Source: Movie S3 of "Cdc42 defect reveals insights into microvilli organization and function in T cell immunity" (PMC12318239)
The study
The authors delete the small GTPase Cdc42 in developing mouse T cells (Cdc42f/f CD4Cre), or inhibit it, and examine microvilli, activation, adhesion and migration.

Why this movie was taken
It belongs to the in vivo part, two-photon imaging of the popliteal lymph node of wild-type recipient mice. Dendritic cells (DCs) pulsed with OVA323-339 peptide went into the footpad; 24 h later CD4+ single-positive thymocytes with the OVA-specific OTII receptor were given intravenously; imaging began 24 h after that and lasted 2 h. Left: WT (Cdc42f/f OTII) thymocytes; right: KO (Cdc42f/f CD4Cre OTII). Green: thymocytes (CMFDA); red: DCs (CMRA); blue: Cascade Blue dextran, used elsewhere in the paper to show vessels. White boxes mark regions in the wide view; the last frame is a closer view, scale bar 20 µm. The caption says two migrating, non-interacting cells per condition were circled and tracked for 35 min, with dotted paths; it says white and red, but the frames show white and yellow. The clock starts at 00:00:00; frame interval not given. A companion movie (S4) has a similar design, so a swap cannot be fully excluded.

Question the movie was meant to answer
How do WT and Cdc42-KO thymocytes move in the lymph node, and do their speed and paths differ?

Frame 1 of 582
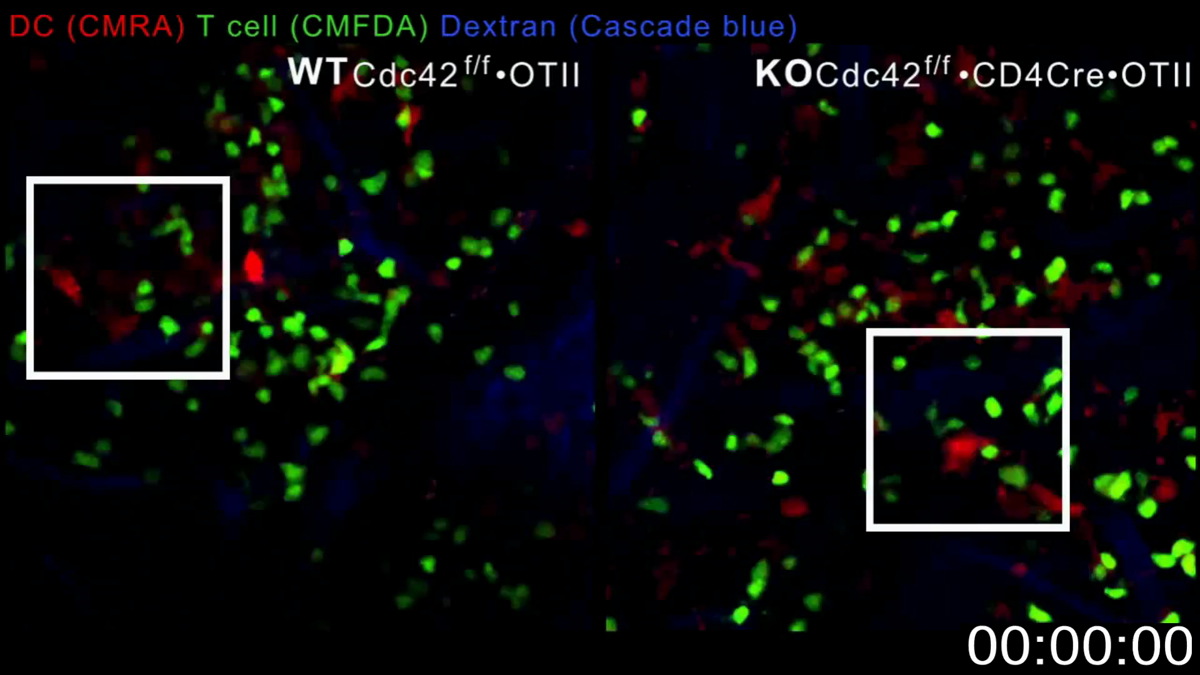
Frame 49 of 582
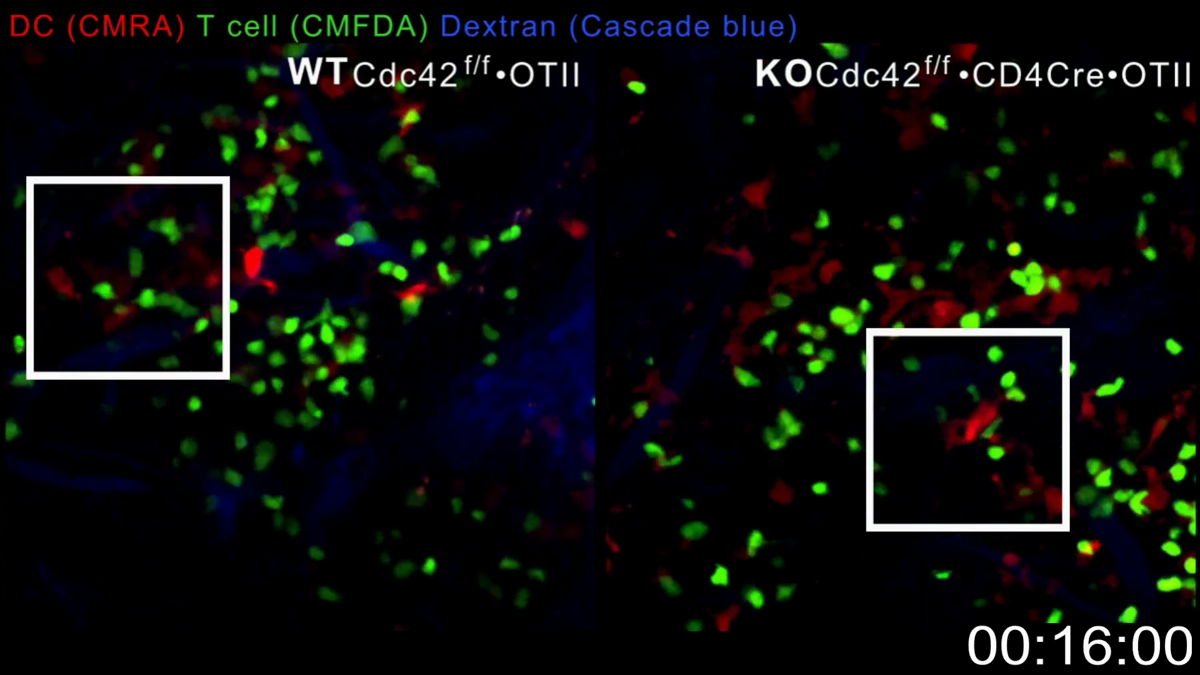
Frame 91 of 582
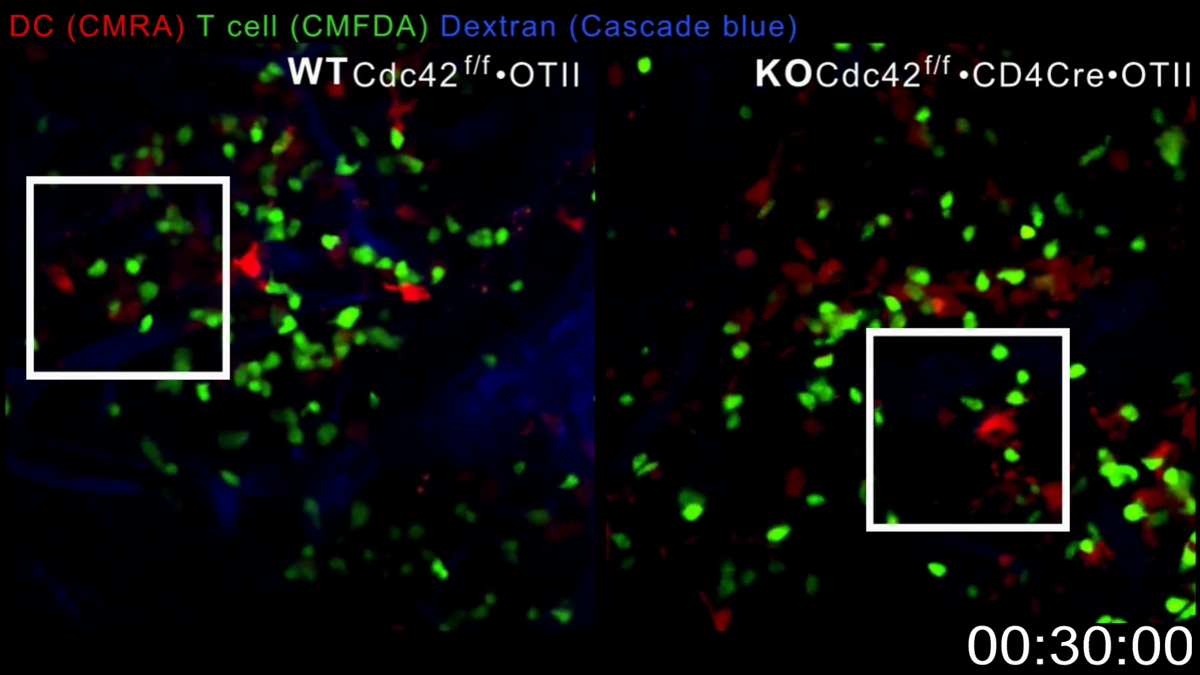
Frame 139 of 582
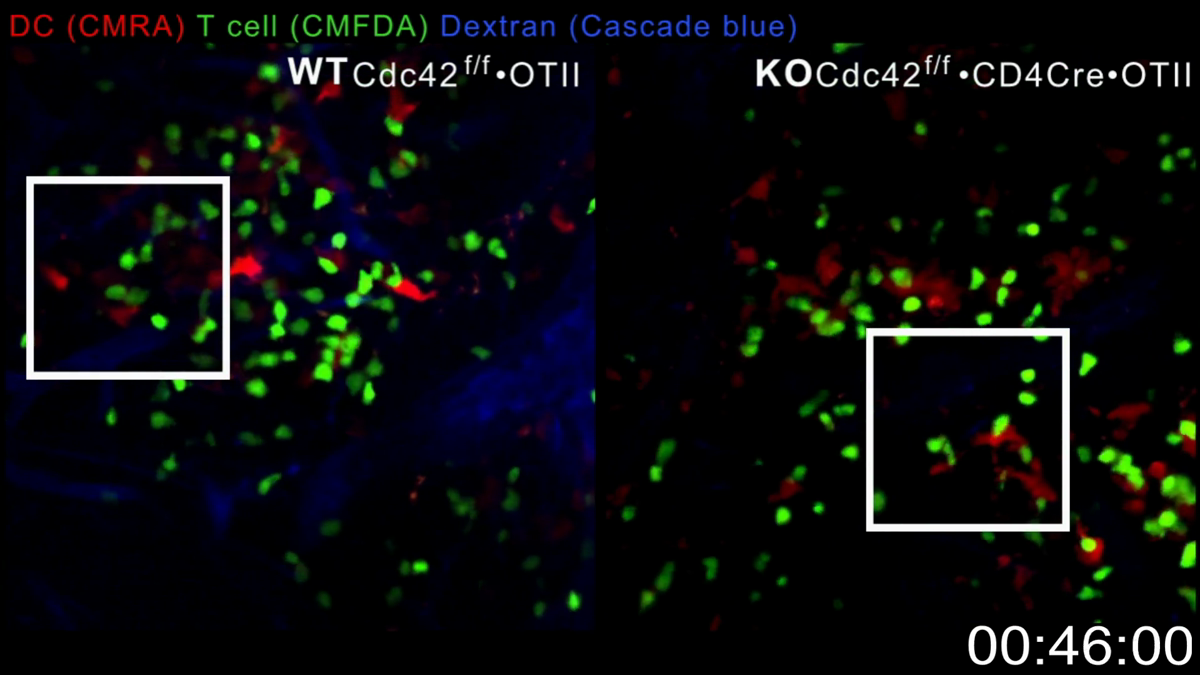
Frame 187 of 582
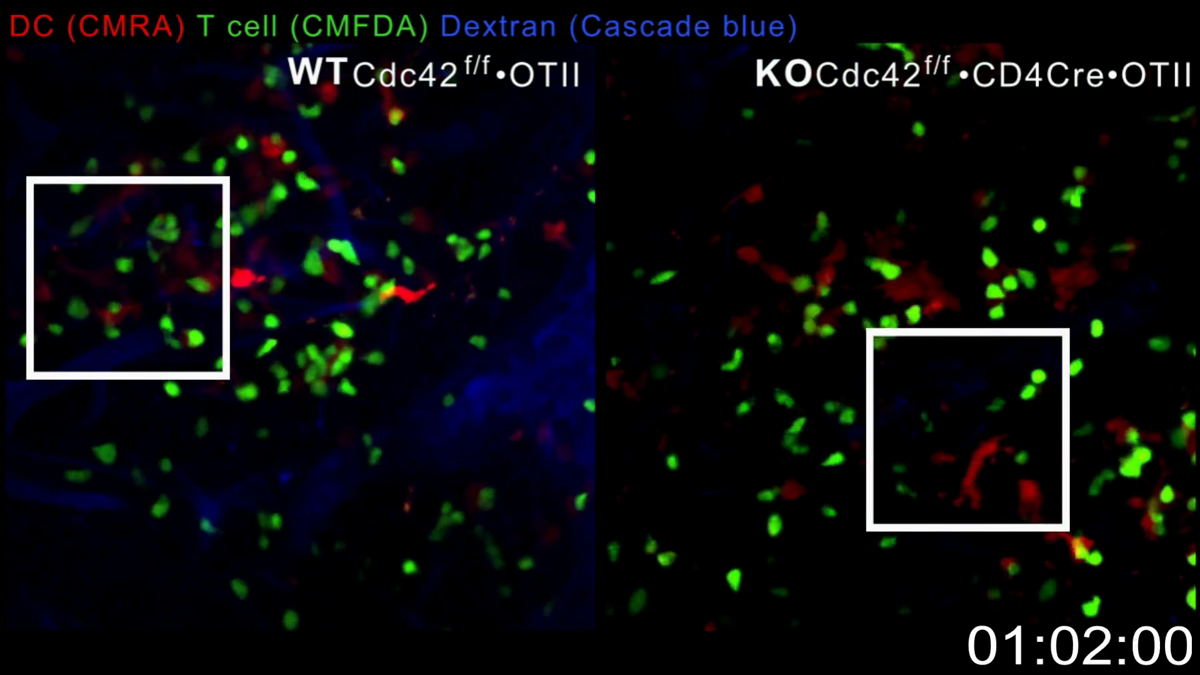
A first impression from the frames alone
Cdc42-deficient thymocytes move faster than WT, mainly close to antigen-bearing dendritic cells. Frames: the tracking recorded in the notes gives median speeds of about 1.75 (KO) and 1.15 µm/min (WT). The difference is present from the first 16 min. Five-minute displacement is about 5 against 3 µm near DCs, and 6 against 4.5 µm away from them. Established knowledge: Cdc42 supports actin organisation and polarity, so a simple prediction is slower crawling; antigen recognition and integrin adhesion slow T cells. Inference: Cdc42 may act partly as a brake, strengthening adhesion or antigen-dependent stopping, with loss releasing cells. This is probably close to the question the movie was made for. The dependence on DC proximity is the less expected part.

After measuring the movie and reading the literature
T cells without Cdc42 move faster
In this lymph-node movie, developing T cells lacking Cdc42 move about 1.4 times as far in five minutes as normal ones, as the paper itself reports, but the excess is not concentrated at the antigen-bearing dendritic cells and is not seen in the one movie where both kinds share a node.

T cells crawl through a lymph node until they meet a dendritic cell (DC) carrying their antigen, then slow or stop. The first reader saw Cdc42-null OTII thymocytes moving faster than wild type, mainly near DCs, and proposed that Cdc42 acts partly as a brake.

The decisive tests, unpulsed DCs and both genotypes mixed in one DC-rich field, are not available. Two tests that could be run came out against parts of the finding. First, the excess is not concentrated at DCs: the KO/WT displacement ratio is 1.48 within 10 µm and 1.63 at 10-40 µm (ratio of ratios 0.91, 0.69-1.17), and following the same cells near and far shows no clear change (12 of 20 WT and 10 of 17 KO faster when far). Second, in Movie S2, where both genotypes share one node beside a vessel, KO cells are not faster; WT is equal or faster. S2 differs in dye, time, place and cell density, and DCs are not shown, so it limits the claim without refuting it.

The overall difference in S3 itself holds. KO cells move a median 3.57 µm in 5 min (617 segments) against 2.48 (838) after drift and common motion are removed; 147 of 227 KO tracks exceed the WT track median, and the spatial-block ratio is 1.43 (1.20-1.64). A measure without cell linking agrees, and the tracker responds to an imposed speed change. Genotypes converge only beyond 40 µm, from 54 KO segments and mostly dim WT cells in another part of the field.

S4 is no independent repeat: its KO view is the same recording, and its WT view appears to be too.

The source paper reports the finding. Movie S3 is titled with it; Fig. 7C and 7D plot faster KO movement in disengaged and, proportionally more, engaged cells, with fewer and shorter contacts. Groups were defined by track displacement. Fig. S8E shows impaired KO migration in vitro; Fig. S10 shows vessel adhesion only.

The best explanation is weaker stopping and adhesion after antigen recognition (about 55%), supported by the paper's stated three experiments; the cause is untested here. A field difference is the main rival (about 30%). The closest parallel outside the paper is Ena/VASP loss (PMC9222560). The speed difference is real in these pixels but already published; the DC-proximity addition is not supported.

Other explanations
1. Field, animal or imaging-plane difference rather than genotype, for this movie pair (about 0.3). For: one field each; WT displacement varies from 2.3 to 3.6 µm within its own field, more than the genotype gap; DC-mask area is 0.7% WT and 1.4% KO; S2, with both genotypes in one node, shows no KO excess. Against: the paper's stated three experiments; block bootstrap 1.20-1.64, which tests within-field sampling only.
2. Tracking, crowding, brightness or drift artefact (about 0.05). Against: three link limits, linking-free check, common-motion correction, late half, and most brightness and crowding bins. For: gap nearly absent in the dimmest and most crowded bins.
3. Generally faster crawling in KO, independent of antigen (about 0.05). Against: S2; SP KO cells migrate worse on ICAM-1 with CCL19 (Fig. S8E); Cdc42-null SP thymocytes migrate poorly to MIP-3β (PMC3063799).
4. A contact-range effect hidden by 2D projection, dim DCs and imperfect segmentation (about 0.05). Three red thresholds gave the same flat pattern, but depth is not available.
S2 caveats: WT cells are about four times denser (43 against 11.5 detections per frame), which can inflate WT speed through mislinking at wide limits; dyes differ and frames are 100 s apart.

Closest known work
PMC12318239 (source, opened): same result, nearly the same interpretation; nearest.
PMC9222560 (opened): EVL/VASP dKO OT-I cells with pulsed BMDCs move faster and arrest less than WT, with normal motility without antigen; same logic, different actin regulators, CD8 cells.
PMC3063799 (opened): Cdc42-null SP thymocytes migrate less to MIP-3β in vitro, fibronectin adhesion unchanged; same gene, opposite sign.
PMC4431811 (opened): dyes and imaging conditions alter measured T cell motility; relevant caveat.
PMC6682365 (title and opening only): OT-II cells form fewer stable conjugates with ICAM-deficient DCs.
Left as new beyond the source: only the flat KO/WT ratio between 0 and 40 µm from DCs, from one field per genotype.

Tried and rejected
Plain phase correlation returned zero drift, probably because of static overlays; replaced by windowed correlation of dextran and checked by removing the median cell motion. S4 rejected as a replicate. DC-proximity gradient within 40 µm tested three ways and not found. Crowding, brightness and link limit do not explain the overall gap. S2 tracked as a shared-node test; it did not repeat the excess. A check failed on a library argument.

